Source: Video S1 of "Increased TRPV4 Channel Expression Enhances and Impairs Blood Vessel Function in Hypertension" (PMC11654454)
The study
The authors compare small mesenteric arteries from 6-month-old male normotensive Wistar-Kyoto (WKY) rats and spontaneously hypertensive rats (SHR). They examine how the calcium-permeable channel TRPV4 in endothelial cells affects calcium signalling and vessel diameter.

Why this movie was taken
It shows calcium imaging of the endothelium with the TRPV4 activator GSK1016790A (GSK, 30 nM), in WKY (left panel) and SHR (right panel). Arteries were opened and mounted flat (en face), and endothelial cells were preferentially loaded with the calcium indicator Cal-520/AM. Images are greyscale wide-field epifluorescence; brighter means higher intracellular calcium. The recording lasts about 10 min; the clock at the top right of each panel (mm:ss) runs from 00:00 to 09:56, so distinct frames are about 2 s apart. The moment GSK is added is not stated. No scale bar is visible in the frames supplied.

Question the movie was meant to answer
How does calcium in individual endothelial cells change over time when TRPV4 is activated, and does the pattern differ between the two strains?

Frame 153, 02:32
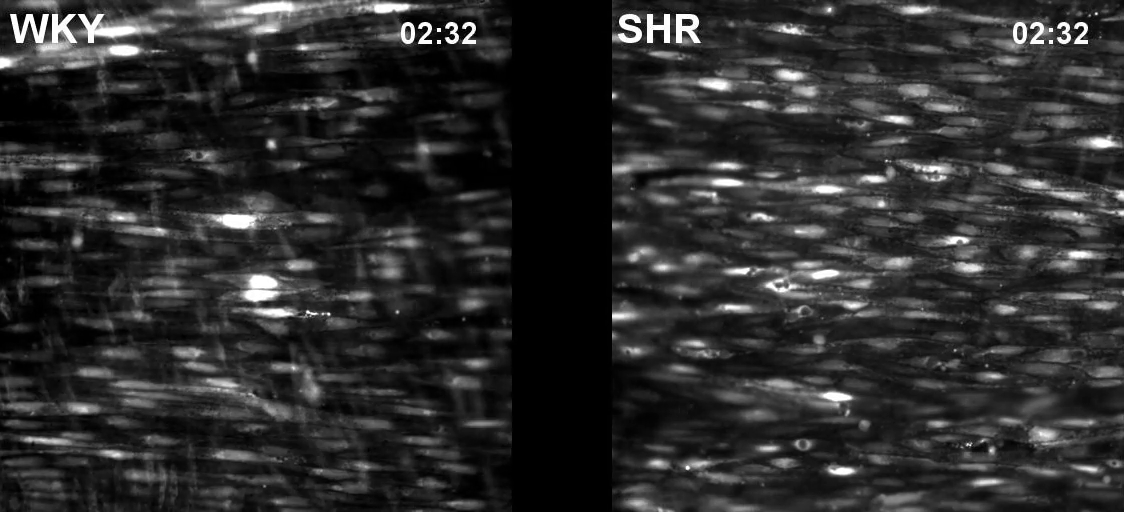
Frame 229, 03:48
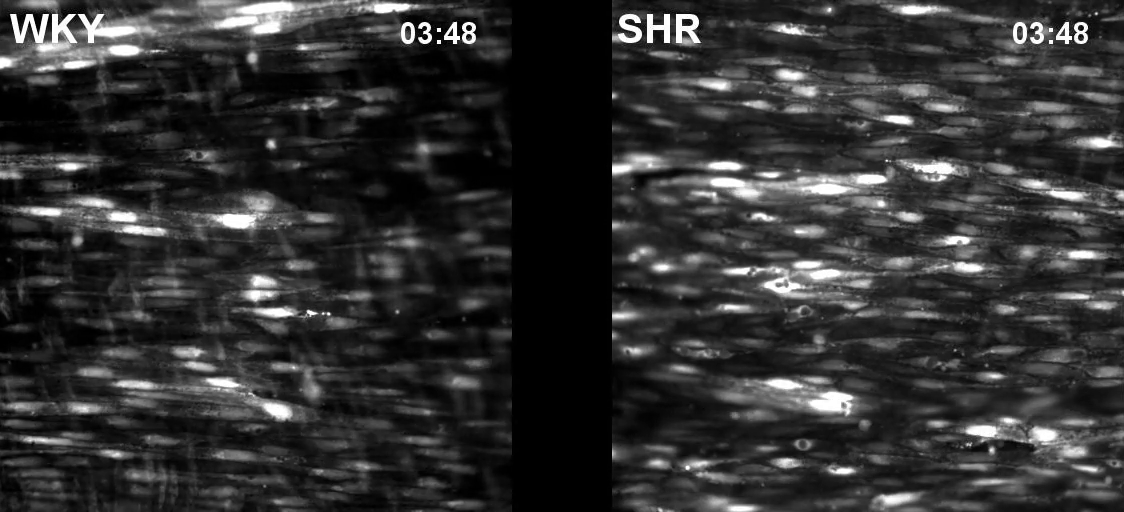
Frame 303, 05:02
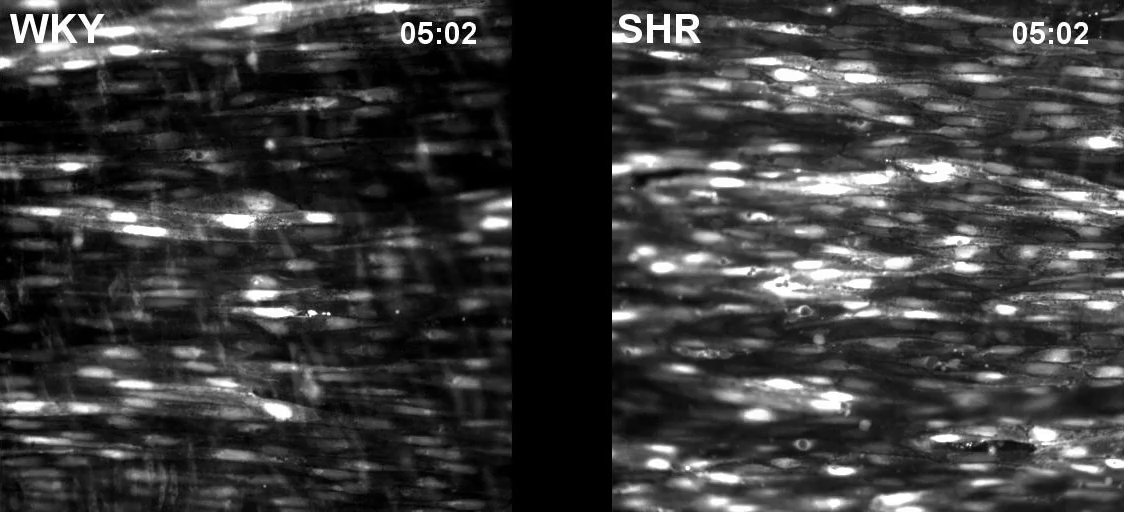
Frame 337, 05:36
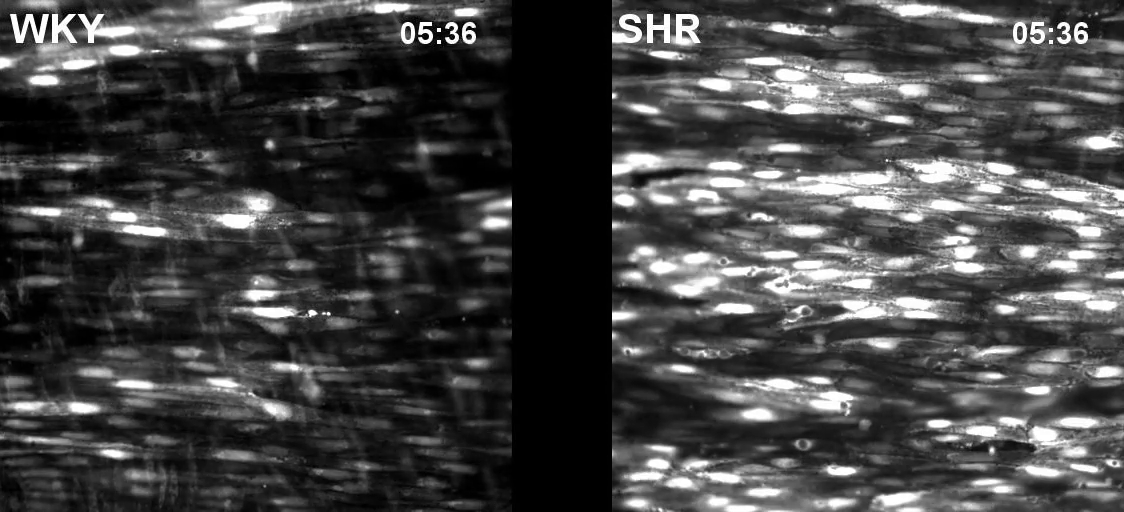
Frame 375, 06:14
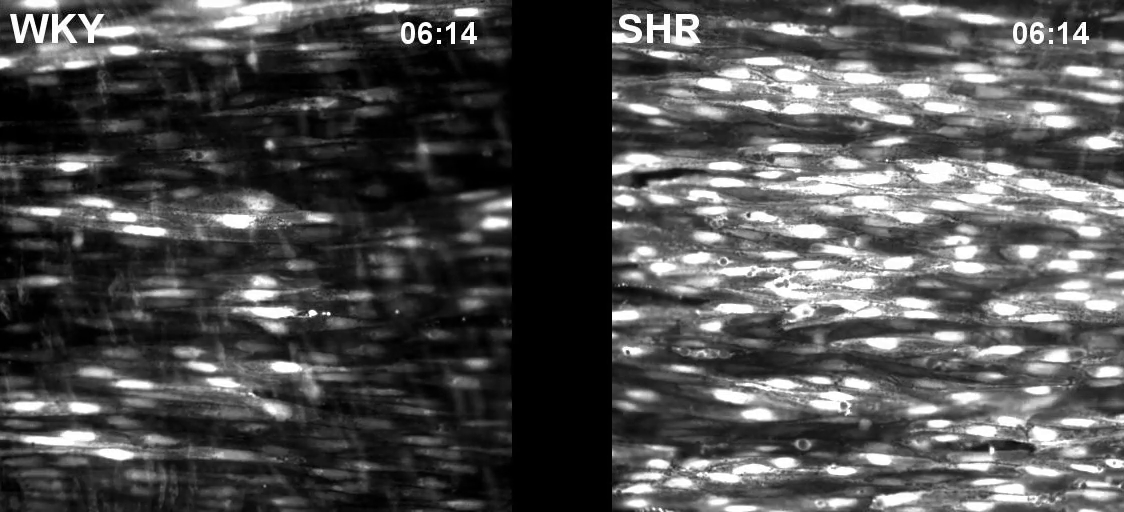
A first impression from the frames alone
Signalling mode differs: WKY cells mostly spike and recover, most SHR cells lock into a sustained calcium rise. Frames: SHR recruits cell by cell until most of the upper and middle sheet stays bright. WKY keeps firing brief spikes in cells that return to baseline, with only a minority held high. Knowledge: TRPV4 entry can trigger IP3-receptor release, and pumps end each event. Inference: the same drug dose leaves the two sheets on opposite sides of an entry-versus-clearance threshold, so the difference may be a change of mode and not only of size. Sustained calcium could prolong SK/IK and nitric oxide signalling, or desensitise or injure the cells. There is one artery per strain, and saturation hides amplitude.

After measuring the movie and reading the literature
Hypertensive artery lining cells lock into high calcium
After the same dose of a TRPV4-opening drug, 289 of 334 lining cells in one hypertensive rat artery ended with calcium held high against 99 of 360 in one normal artery, a shift the source paper already reports and plots.

The first reader's core observation is real. Over the last 150 s, 289 of 334 cells in the hypertensive (SHR) artery stay continuously elevated, against 99 of 360 in the normotensive (WKY) artery; none did so in either panel in the first 100 s. A floor-fitting method agrees: 292 of 334 against 116 of 360. Cells that spike repeatedly but are not held high number 146 of 360 in WKY and 23 of 334 in SHR.

Artefacts do not explain it. Never-clipped cells give 57 of 61 against 46 of 280. Subtracting local haze reduces the contrast to 200 of 322 against 83 of 358 but does not abolish it. Cells matched for resting brightness and all image bands agree, drift was small and corrected, and aligning onsets leaves 95% against 20%.

Two statements need narrowing. 'WKY cells mostly spike' is too strong: late in the film 169 of 360 are quiet, 92 intermittent and 99 sustained, and the WKY fraction is still creeping up. Second, my data do not show the switch within single cells. Spikes often precede plateaus, but no more than with shuffled onset times in SHR (62% against 61%) and barely more in WKY (79% against 72%), and average spike rate within SHR cells does not fall afterwards. A difference of size or timing therefore remains a serious rival to a difference of mode.

The cause is untested here: the film has no blocker, calcium-free control, pump block or replicate. The source paper supplies the case for greater TRPV4 entry, with more channel and less IP3 receptor. The first reader's entry-versus-clearance threshold is compatible but unmeasured. Spikes are about twice as wide in SHR before the drug response, but they also rise more slowly, and temperature or playback mismatch between two single recordings could do this. An earlier study reports a much smaller lengthening of basal subcellular events in SHR.

The finding is not new. The source paper makes it its central claim: a larger slow component with unchanged fast component over five doses, single-cell switching traces and more sustained cells in five animals per strain. The movie's own legend says so, and Fig. 1 links it to lost dilation at high dose. The supplementary figure images could not be opened. I score it as confirmed in these two arteries, only partly supported in mechanism, and already published.

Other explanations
1. Size or timing, not mode: WKY is a weaker version of the same response. For: WKY still creeping up; half of late-active WKY cells sustained; no fall of spiking within cells. Against: Fig. 2C has an equal fast but larger slow component in SHR; 200 s after each panel's onset 95% of SHR and 20% of WKY cells are elevated. About 35%.
2. Slower clearance in SHR contributes. For: low-floor spikes are wider in SHR before the drug response (5-100 s: cell-level median half-width 11.8 s, 58 events in 54 cells, vs 6.5 s, 51 events in 39 cells). Against: the rise is slower too (4.9 vs 2.7 s), so it is not a pure pump effect; one artery each. About 20%.
3. Recording conditions (temperature, dye, playback rate, drug arrival). For: SHR events are about twice as wide and first spikes later (median 268 vs 155 s). Against dye alone: width hardly varies with baseline brightness within a strain. SHR Fig. 3C spikes look similarly wide by eye. My playback-rate test was inconclusive. About 45% as cause of width and delay; about 10% as main cause of the sustained difference.
4. Clipping, haze or drift. Haze accounts for part: SHR falls from 86.5% to 62% after background subtraction. The contrast survives it and survives in unclipped cells. About 5% as main cause.

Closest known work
PMC11654454 (source; opened): the nearest. Same claim, in replicates, with the dose series and cell classification the first reader proposed. Nothing of the main finding is left as new.
PMC6692577 (Heathcote 2019; opened in passages): same group; TRPV4 agonist gives a slow global rise plus propagating waves in mesenteric endothelium; TRPV4 block inhibits both and store depletion modifies the signal. No strain comparison in the passages read.
PMC6791503 (Wilson 2019; opened in passages): basal subcellular events in WKY vs SHR; text gives longer duration (1.57 vs 1.39 s) and fall time (2.4 vs 2.0 s) in SHR with unchanged rise, although its abstract says shorter. My wider spikes are in the same direction as the text but much larger and also rise more slowly.
PMC5666316 and PMC7845413: seen only in search results, not opened; TRPV4-KCa2.3 uncoupling in hypertension, and sustained Ca rises to TRPV4 agonist in endothelial cells.

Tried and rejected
Clipping, baseline brightness, drift and image region do not explain the contrast; haze reduces but does not remove it. Onset alignment does not remove it. Playback-rate test inconclusive: noise correlation and periodicity are alike in both panels, probably set by video compression. Withdrawn from my first draft: that spikes lead into plateaus (fails the shuffled-onset control), and that the filmed pair is more extreme than the paper's averages: with a mean + 3 SEM cut like the paper's I get 95/360 (26%) and 132/334 (40%), a ratio of 1.5 against about 2 in Fig. 3E.

